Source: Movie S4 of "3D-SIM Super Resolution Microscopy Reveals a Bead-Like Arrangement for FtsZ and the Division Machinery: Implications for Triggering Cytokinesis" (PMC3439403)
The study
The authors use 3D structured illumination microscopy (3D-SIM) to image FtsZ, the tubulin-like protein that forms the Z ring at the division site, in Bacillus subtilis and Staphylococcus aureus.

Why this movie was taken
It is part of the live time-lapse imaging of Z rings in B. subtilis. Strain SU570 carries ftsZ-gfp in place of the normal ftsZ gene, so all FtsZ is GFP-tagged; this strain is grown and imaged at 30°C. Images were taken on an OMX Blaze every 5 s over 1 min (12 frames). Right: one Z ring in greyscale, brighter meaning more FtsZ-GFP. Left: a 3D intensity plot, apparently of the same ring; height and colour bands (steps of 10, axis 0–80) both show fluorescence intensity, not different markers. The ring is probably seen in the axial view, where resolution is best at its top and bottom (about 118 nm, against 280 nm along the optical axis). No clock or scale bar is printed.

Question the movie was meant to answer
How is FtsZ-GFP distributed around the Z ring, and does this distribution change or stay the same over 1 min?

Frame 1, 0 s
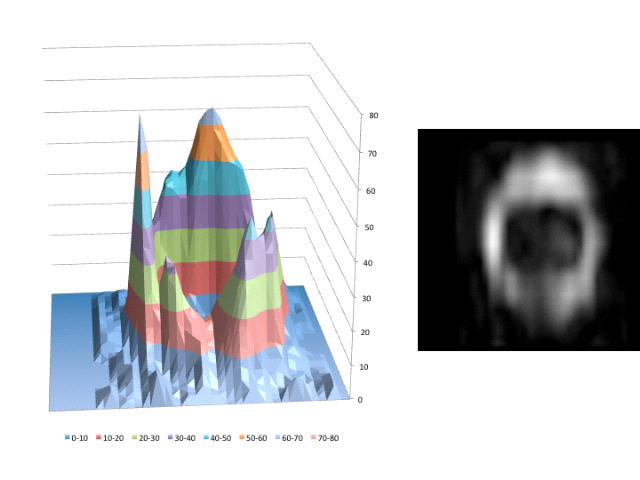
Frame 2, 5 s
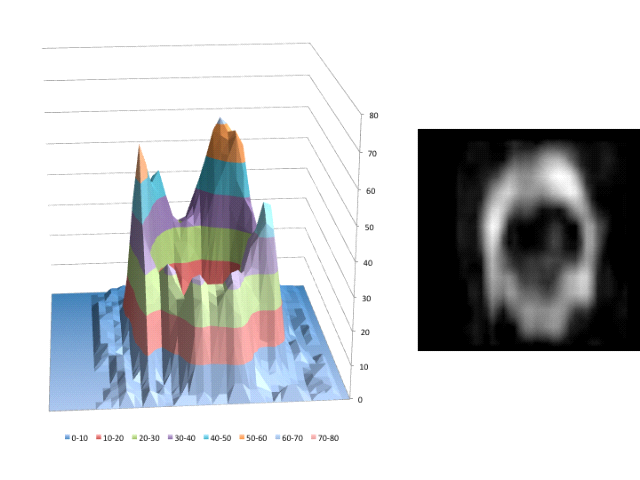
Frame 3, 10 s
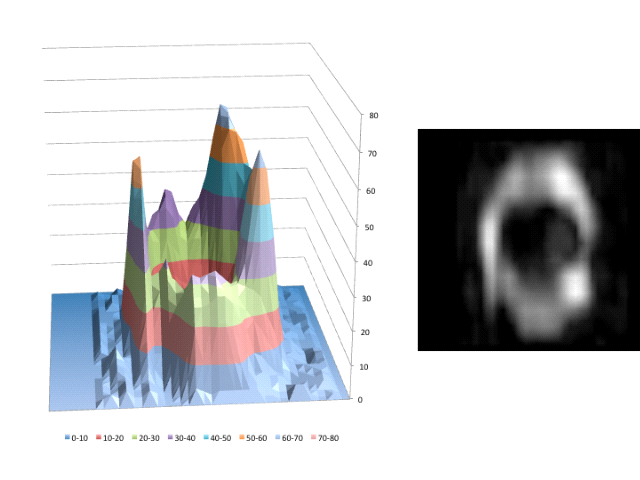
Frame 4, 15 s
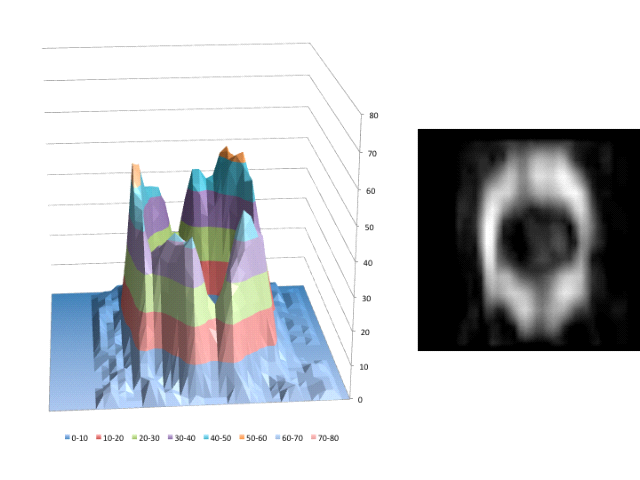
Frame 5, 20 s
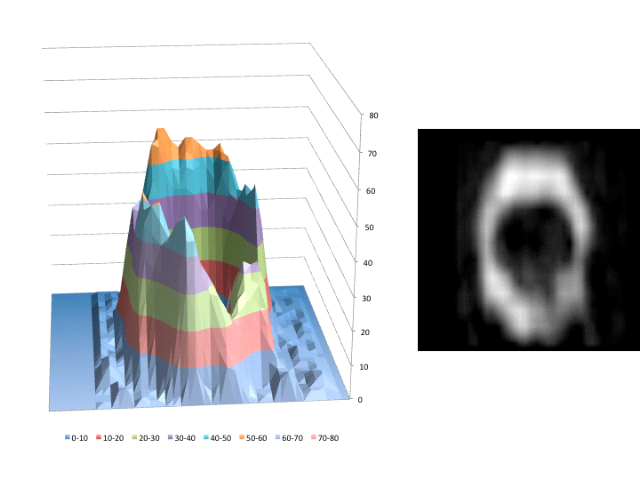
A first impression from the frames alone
The main FtsZ crest may drift repeatedly in one direction along the dense arc, then restart near the adjoining flank. Seen: the crest lies near the middle of the arc at 0 s and closer to the opposite flank at 5-15 s. The arc is a broad plateau at 20 s and splits at 25 s, with one peak at each end. At 30 s the crest is on the adjoining-flank side. It is central at 35 s, on the opposite-flank side at 40-50 s, and back on the adjoining-flank side at 55 s. By eye this gives two passes in the same direction, each followed by a reappearance at the starting side, about 25-30 s apart. The notes treated these as separate rearrangements. Inference: filaments could treadmill or be recruited along a preferred direction, with new clusters nucleating near the adjoining flank. If the ring is about 0.7 µm wide, the 30-50 s pass averages roughly 10-20 nm/s, which is plausible for treadmilling, although the 35-40 s step is faster. Only two passes are seen, the drift is not smooth, and neighbouring frames are weakly correlated, so chance or a slowly changing tilt could produce it.

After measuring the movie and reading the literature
FtsZ bright spot may drift around ring
In one bacterial division ring, the brightest patch of FtsZ on the upper arc appears to slide twice in the same direction within a minute, which would fit the treadmilling of FtsZ filaments found years later, but one arc of one ring over twelve frames cannot rule out chance.

FtsZ-GFP marks the ring that a Bacillus subtilis cell builds before dividing. The first reader saw the brightest patch of the upper arc drift twice in one direction and restart near the left flank. Measured relative to the ring centre, the positions are as described: right at 5-15 s, left at 20-25 s, moving right through 40 s and staying there to 50 s, left again at 55 s.

Is the order more than chance? Only 1 of 4 arcs in the two single-ring movies says so. For that arc, a cross-correlation favours rightward shifts at p of about 0.01 under every per-frame way of centring the ring. But p is 0.08 with no centring and 0.19 with one fixed box. Simple run counts give p=0.16 and 0.29, though two long rising runs give 0.048. The first half alone gives p=0.48, the second 0.014. The lower arc and whole ring show no direction. The positions are confirmed; the two-pass pattern only partly.

None of three other movies clearly repeats it. S5 leans the same way on its upper arc, but p is 0.26 after whole-ring registration. In S3, re-run with registration, 4 of 34 arcs reach p<0.05, two in each direction, with no common sign. Four S. aureus rings show nothing. These nulls are weak: simulated one-way treadmilling passes the threshold in only 15-38% of runs.

The cause is untested: I found no fixed time-lapse, slow mutant or 1 s sampling. Bright regions outlast a frame more than shuffling allows. Assuming a 0.89 µm ring, the shift is 22-25 nm/s, near the 27-28 nm/s later measured in B. subtilis. I favour treadmilling clusters, with one arc's net motion chosen by eye. Bidirectional treadmilling gives so strong a result in only 3-5% of simulations, so chance or selection is still needed. Tilt or reconstruction error is less likely, since drift correction strengthens the effect, but crest position correlates with ring height (rho=-0.61, p=0.033, uncorrected) and streaks appear in fixed rings too.

The source paper reports rapid redistribution and rejects passive rotation. Its time-lapse FtsZ figures show intensities and gaps, without direction or speed. Bidirectional treadmilling is now established. A fixed restart site or preferred direction would be new, but this evidence is too thin. The value is modest: a 2012 movie that may hold an early glimpse of treadmilling.

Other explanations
1. Chance run among clusters that turn over in place, chosen by eye (about 33%). For: 1 of 4 arcs; arc picked after viewing; two of three run counts not significant; first half p=0.48; S5 p=0.26. In Fig 5 gaps fill at a fixed place. Against: 0 of 80 simulated immobile-turnover runs reached |z|>2.4, with a noise model of mine; robust to per-frame registration.

2. Tilt, focus or 3D-SIM reconstruction artefact (about 13%). For: the ring drifts about 13-15 px left and its height jumps in frames 1, 9 and 11; crest position correlates with ring height, rho=-0.61, p=0.033, uncorrected; the S5 upper arc leans the same way; vertical streaks also occur in static images of fixed rings (Fig S2). Against: drift correction strengthens the effect; crest does not track centre x, p=0.53; a field-wide fringe drift should give S3 rings one sign, but means are 0.23 and -0.30.

3. Whole-ring or passive cell rotation (under 3%). Against: no shared polar rotation. The authors also argue that images are not superimposable by rotation.

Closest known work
Nearest: PMC8079713 (opened in passages): VerCINI kymographs at 1 frame/s of FtsZ-GFP in upright B. subtilis; median 27-28 nm/s in mature and constricting rings, 13-15% immobile. Same: FtsZ moving around the ring at about the speed inferred here. Differs: upright cells, 5x faster sampling, many filaments. It cites the source paper, and says automated speed measurement currently performs poorly.

PMC6386697 (opened in passages): S. pneumoniae FtsZ moves bidirectionally at 30.5 nm/s, lifetime about 17 s; it cites bidirectional treadmilling in B. subtilis at 32 ± 7.8 nm/s. Argues against one preferred direction.

PMC10994842 (opened in passages): PBP2B and FtsZ move asynchronously in B. subtilis.

PMC5485650 (tried, not in the open collection; from memory, the original B. subtilis treadmilling paper). PMC3439403 is the source.

Left as possibly new: only repeated same-direction passes restarting at one site. I did not find that reported, and the data here do not establish it.

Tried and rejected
- Whole-ring rotation: polar p=0.20-0.23 in S4, p=0.31 in S5.
- Lateral drift as the cause: correcting it strengthens the effect.
- Matching S4 or S5 to a ring in S3: best correlation 0.29, no match.
- A common direction across S3: none, before or after per-frame registration. Three of 34 S3 arcs reach p<=0.013 (about 0.4 expected), two of them lower arcs with opposite signs (z -3.08, 2.49). These rings are only 21-68 px wide, registration is rough, and this threshold was set after seeing S4; I treat it as a lead only.
- S. aureus S6: nothing in 4 rings, six frames.
- Positive controls: a synthetic bump is found with 72% power at 8 px/frame, 95% at 12, 5% at 4. One-way simulated treadmilling reaches |z|>2.4 in 15-38% of runs, or 3-7% with half the filaments static. Nulls in S3, S5 and S6 are therefore weak.

